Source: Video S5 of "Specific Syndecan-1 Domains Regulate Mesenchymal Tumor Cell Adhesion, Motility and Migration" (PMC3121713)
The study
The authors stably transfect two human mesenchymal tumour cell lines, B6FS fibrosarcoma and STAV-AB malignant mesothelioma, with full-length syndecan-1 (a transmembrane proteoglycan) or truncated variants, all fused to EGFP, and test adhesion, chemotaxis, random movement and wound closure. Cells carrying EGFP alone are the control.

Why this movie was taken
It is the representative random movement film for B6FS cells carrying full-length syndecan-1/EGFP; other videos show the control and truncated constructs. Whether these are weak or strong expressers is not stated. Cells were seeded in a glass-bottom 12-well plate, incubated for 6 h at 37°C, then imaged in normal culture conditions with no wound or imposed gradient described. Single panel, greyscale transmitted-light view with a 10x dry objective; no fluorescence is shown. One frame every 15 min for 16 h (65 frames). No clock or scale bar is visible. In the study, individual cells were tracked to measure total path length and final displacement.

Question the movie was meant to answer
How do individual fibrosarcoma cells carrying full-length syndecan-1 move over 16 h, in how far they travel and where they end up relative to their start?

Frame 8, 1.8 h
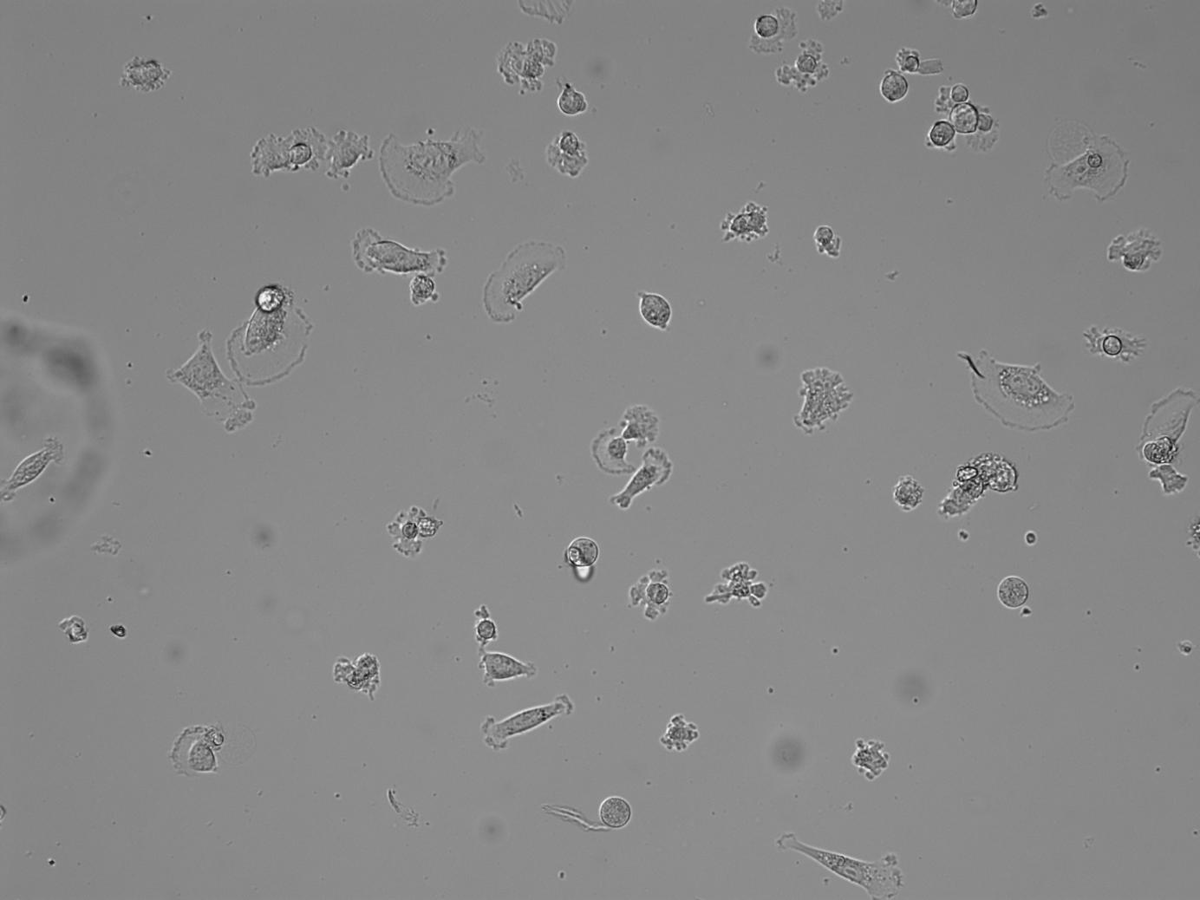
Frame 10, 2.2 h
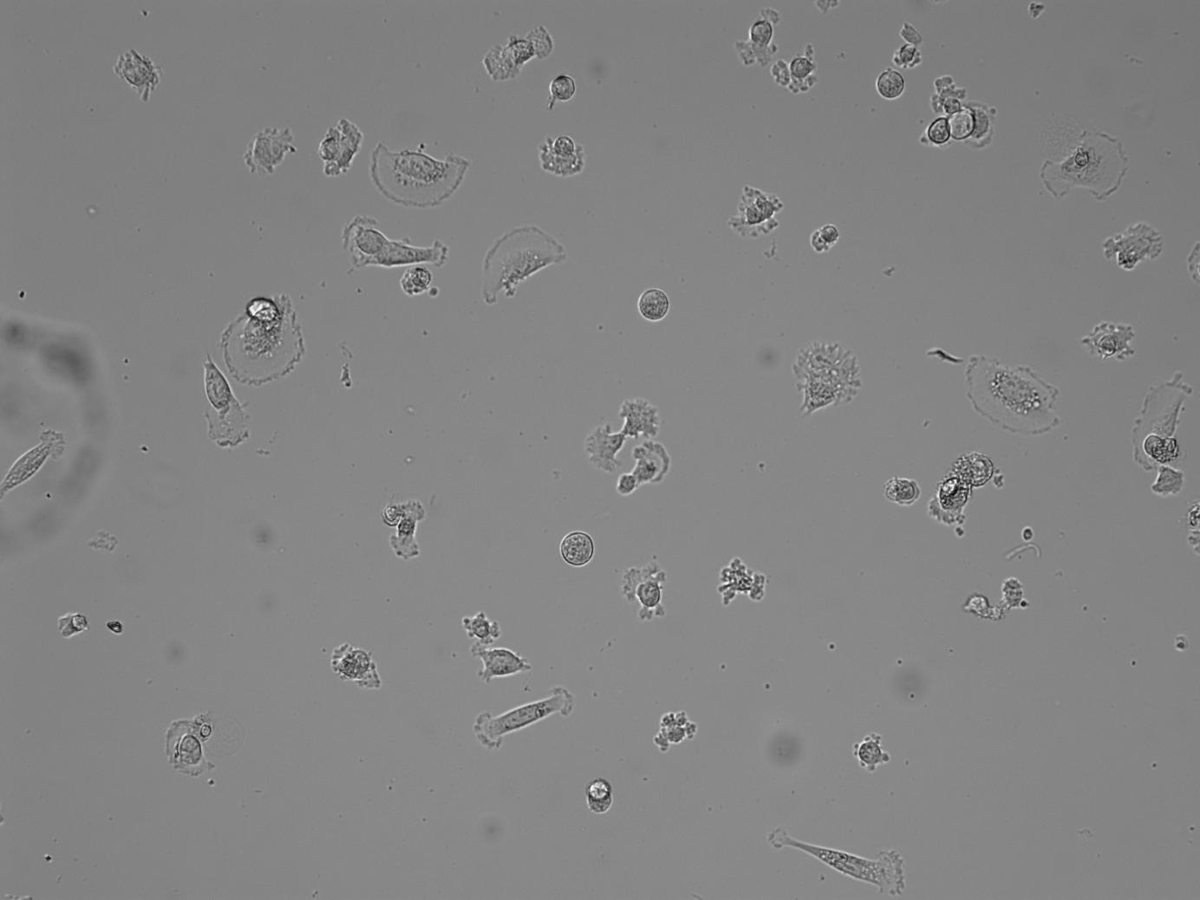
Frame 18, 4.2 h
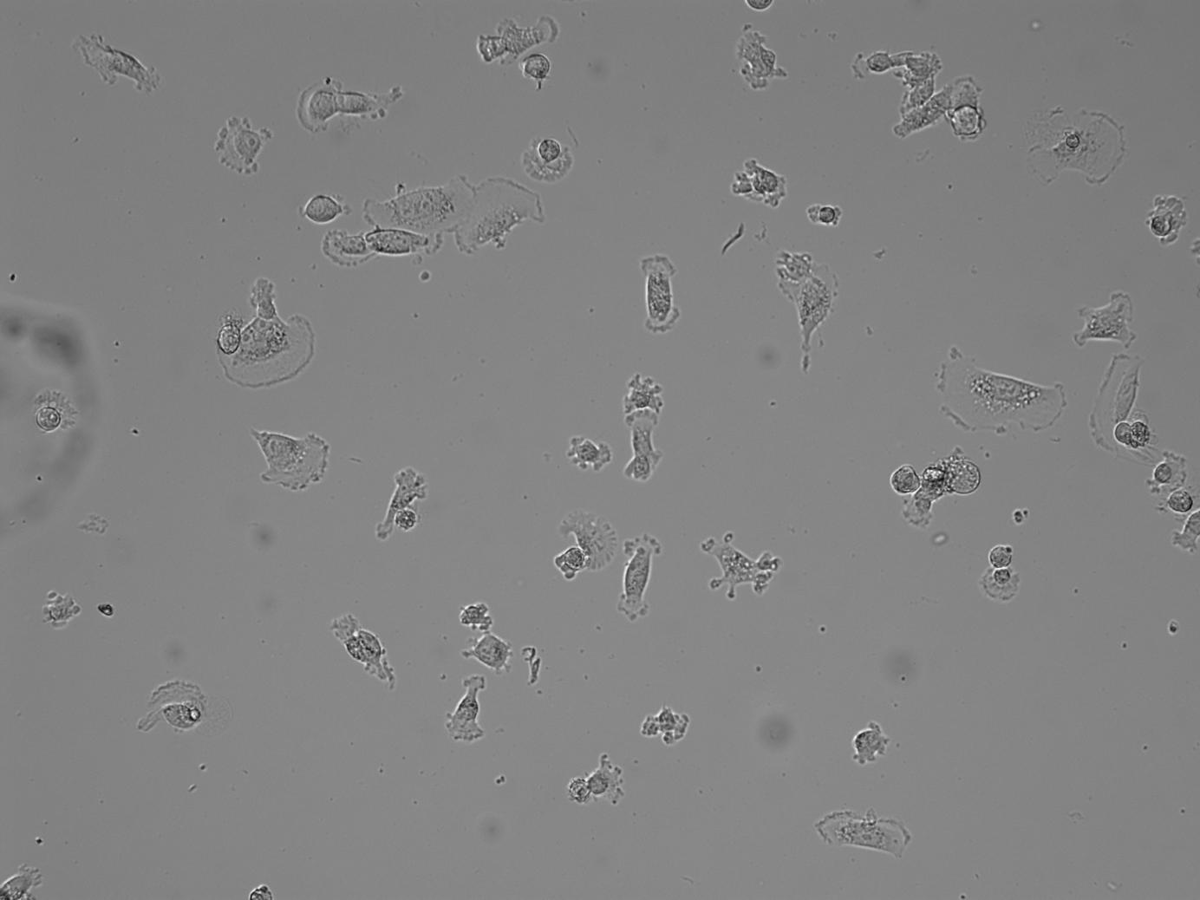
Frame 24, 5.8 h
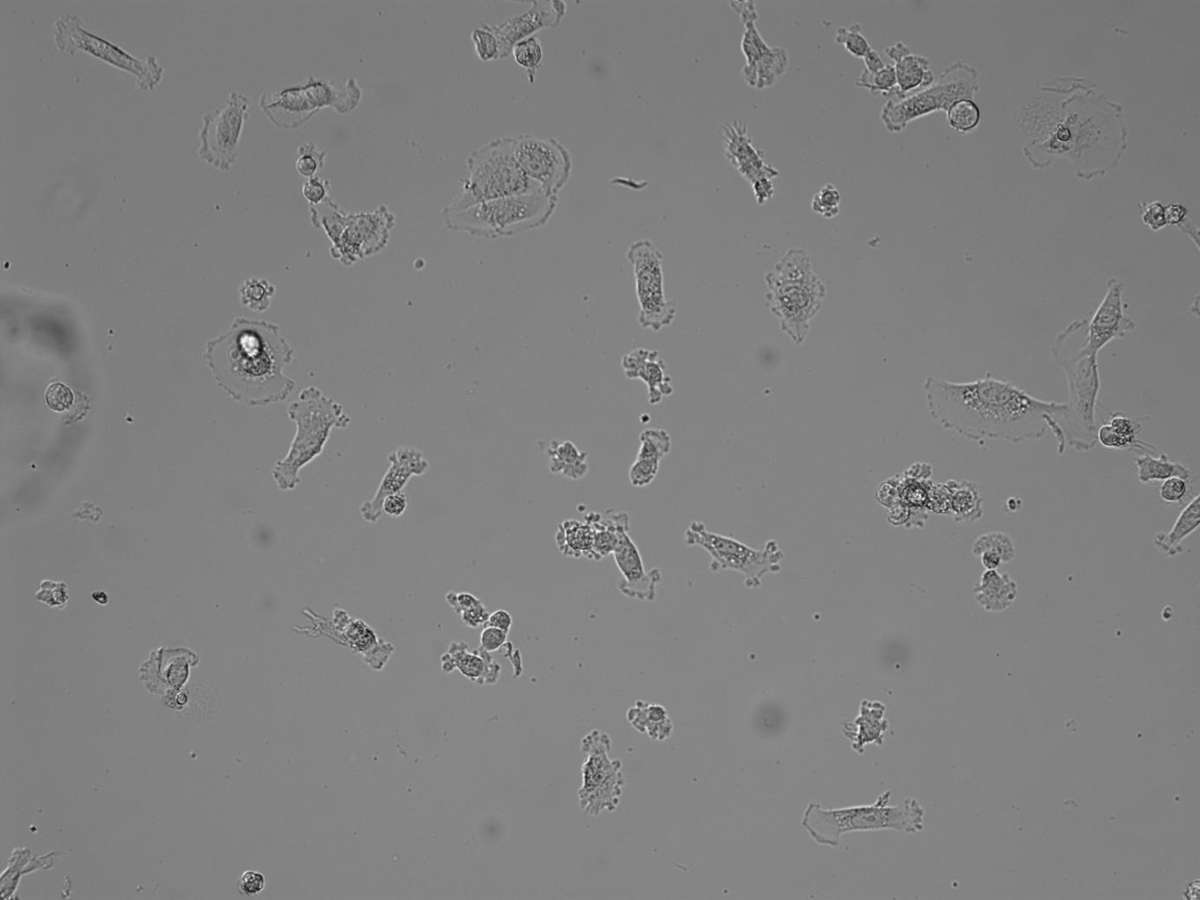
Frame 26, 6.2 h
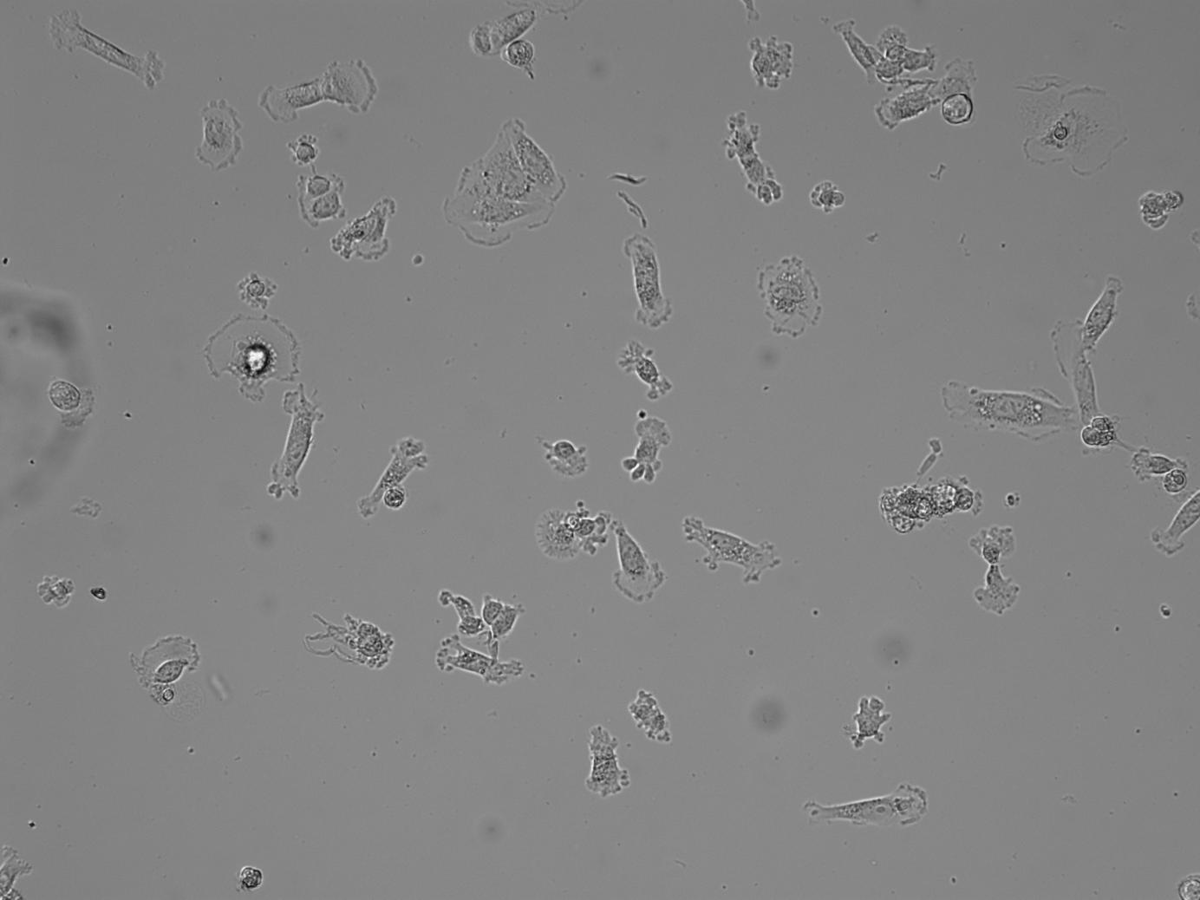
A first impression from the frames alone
Cells carrying an attached object tend to put their broad lamella on the opposite side, as if the cargo marked the rear. Seen: the refractile passenger sits opposite the host's broad lamella at about 1.8-3.5 h and again at 16.0 h, where a large fan faces away from it. The lower crawler keeps its round body behind the lamella from about 7.2 h to at least 14.5 h. The small cell holding the dark particle fans out away from it at 12.8-16.0 h. The spread cell holding a rod-like fragment extends its lamella away from the rod at about 11.2-13.2 h. Counterexamples exist: the refractile body is central at 5.8-6.2 h, and host polarity is unclear around 8-10 h. Established knowledge: retrograde flow carries surface particles away from the leading edge, so cargo position may be a result of polarity. The alternative is that load or local contraction at the cargo sets the rear. The particle case hints at this, because polarity appears only as the cell takes hold of it. The notes treat these cells separately and do not report the shared pattern.

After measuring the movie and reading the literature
Attached debris often sits behind crawling cells
In five of six scored tumour cells carrying a dead cell or scrap of debris, the load lay mostly away from the cell's broad front, and in the three cases where an order could be read the front was there first, so these few cells suggest, but do not prove, that the load follows the rear and does not set it.

The limits come first. No load was placed on any cell, so cause cannot be tested. A lead-lag test in the best-sampled host found no leader, automatic segmentation failed to confirm my hand scoring, and scoring was not blind.

Several fibrosarcoma cells here crawl with something stuck to them: a bright rounded body, what looks like a dead cell with its balloon-like ghost, a rod-shaped scrap. The first reader saw that the broad front tends to lie opposite the load and asked whether the load marks the rear.

The tendency is there, but narrower than stated. Of the four cells named, three are carriers, with median angles of 133°, 121° and 144° between load and lamella. The fourth holds a particle that hardly moves relative to the dish: a tether, not a cargo. Lateral and central periods are long. The ghost-bearing cell carried its load on the flank for about five hours, and the refractile body lay near the cell centre in frames 54-62, which I did not score. In other movies one control EGFP cell (137°) and one cell with a truncated construct (164°) show the pattern, but a second control cell had its load on the front side in all three frames scored (5-51°). That makes 5 of 6 scored carriers.

An order could be read in three events, one in each carrier of this movie, and in all three the front came first. The rod's host was polarised before the rod arrived. The ghost-bearing cell kept its front upward while the load travelled round to the back. The refractile body's host flipped its fan one frame before the body reached the new rear. Another reversal in that host, and the hosts in S1 and S4, could not be ordered. When the ghost-bearing cell met a neighbour, its front turned onto the load (angle 4° at frame 65).

These few events argue against the load setting the rear. They fit the known rearward carriage of surface beads on fibroblasts, and dragging of particles by crawling cells is known in amoebae. Flow itself was not seen. Part or all of the steady opposition could also be geometry, since anything beside the thick body of a fan-shaped cell lies opposite the fan; two of three hosts do not beat a time-shift null.

The source paper's figure for this assay plots only distance and displacement, and the passages searched do not mention loads. Whether a load helps to hold polarity remains open.

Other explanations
1. Geometry and selection: a load resting by the thick cell body of a fan-shaped cell looks opposite the fan by default, and I chose visible carriers and hand-scored them. About 25% as the whole explanation, and likely contributes anyway. For: unladen fan cells have the same shape; nulls not passed in B and C; no blind or automatic confirmation. Against: loads were seen moving from flank to rear in B and C.
2. Cargo sets the rear by load or local contraction: about 8%. For: hours of opposition in B and the first S1 host; flat lead-lag in A and simultaneous turning in S1 leave room for it. Against: lamella first in 3 of 3 orderable events; B's front turned onto the cargo; the second S1 carrier had its load on the front side in 3 of 3 frames.
3. Other or mixed causes, including contact with neighbours: about 2%.
Separate points: full-length syndecan-1 is not required, since 1 EGFP-control host shows the pattern; whether it changes the frequency was not tested. Host D is best read as a tether to a fixed particle (about 85%).

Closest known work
Nearest, opened in passages: PMC5299216. Beads placed at the lamellipodial edge of Swiss 3T3 fibroblasts move back at the speed of retrograde actin flow (46 against 51 nm/s); its introduction says small objects near the edge are carried towards the nucleus. Same: surface objects leave the front. Differs: 1 µm beads, short times, no cell-sized loads, no polarity reversals. Left as new: only an uncontrolled example with large loads over hours.
PMC6364505, opened in passages: Dictyostelium attach and drag microparticles (24 of 44 collisions). Same: incidental carriage. Differs: amoebae; searching its text for rear, front and polarity gave no match.
Abstracts only: PMC12849310, surface particles did not move despite cortical flow in detached Dictyostelium, which is against assuming transport everywhere; PMC7463699, nucleus and dry mass at the rear of spreading fibroblasts, which supports the geometric rival.

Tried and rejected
Automated lamella segmentation: leaked and disagreed, not used. Time-shift null: passed in A, not in B or C. Lead-lag in A: flat, no leader. Ordering in S1 and S4: not readable. Host D as a carrier: rejected. S6: not scorable. Not run: blind scoring, matched unladen cells, placed beads (the last impossible here).

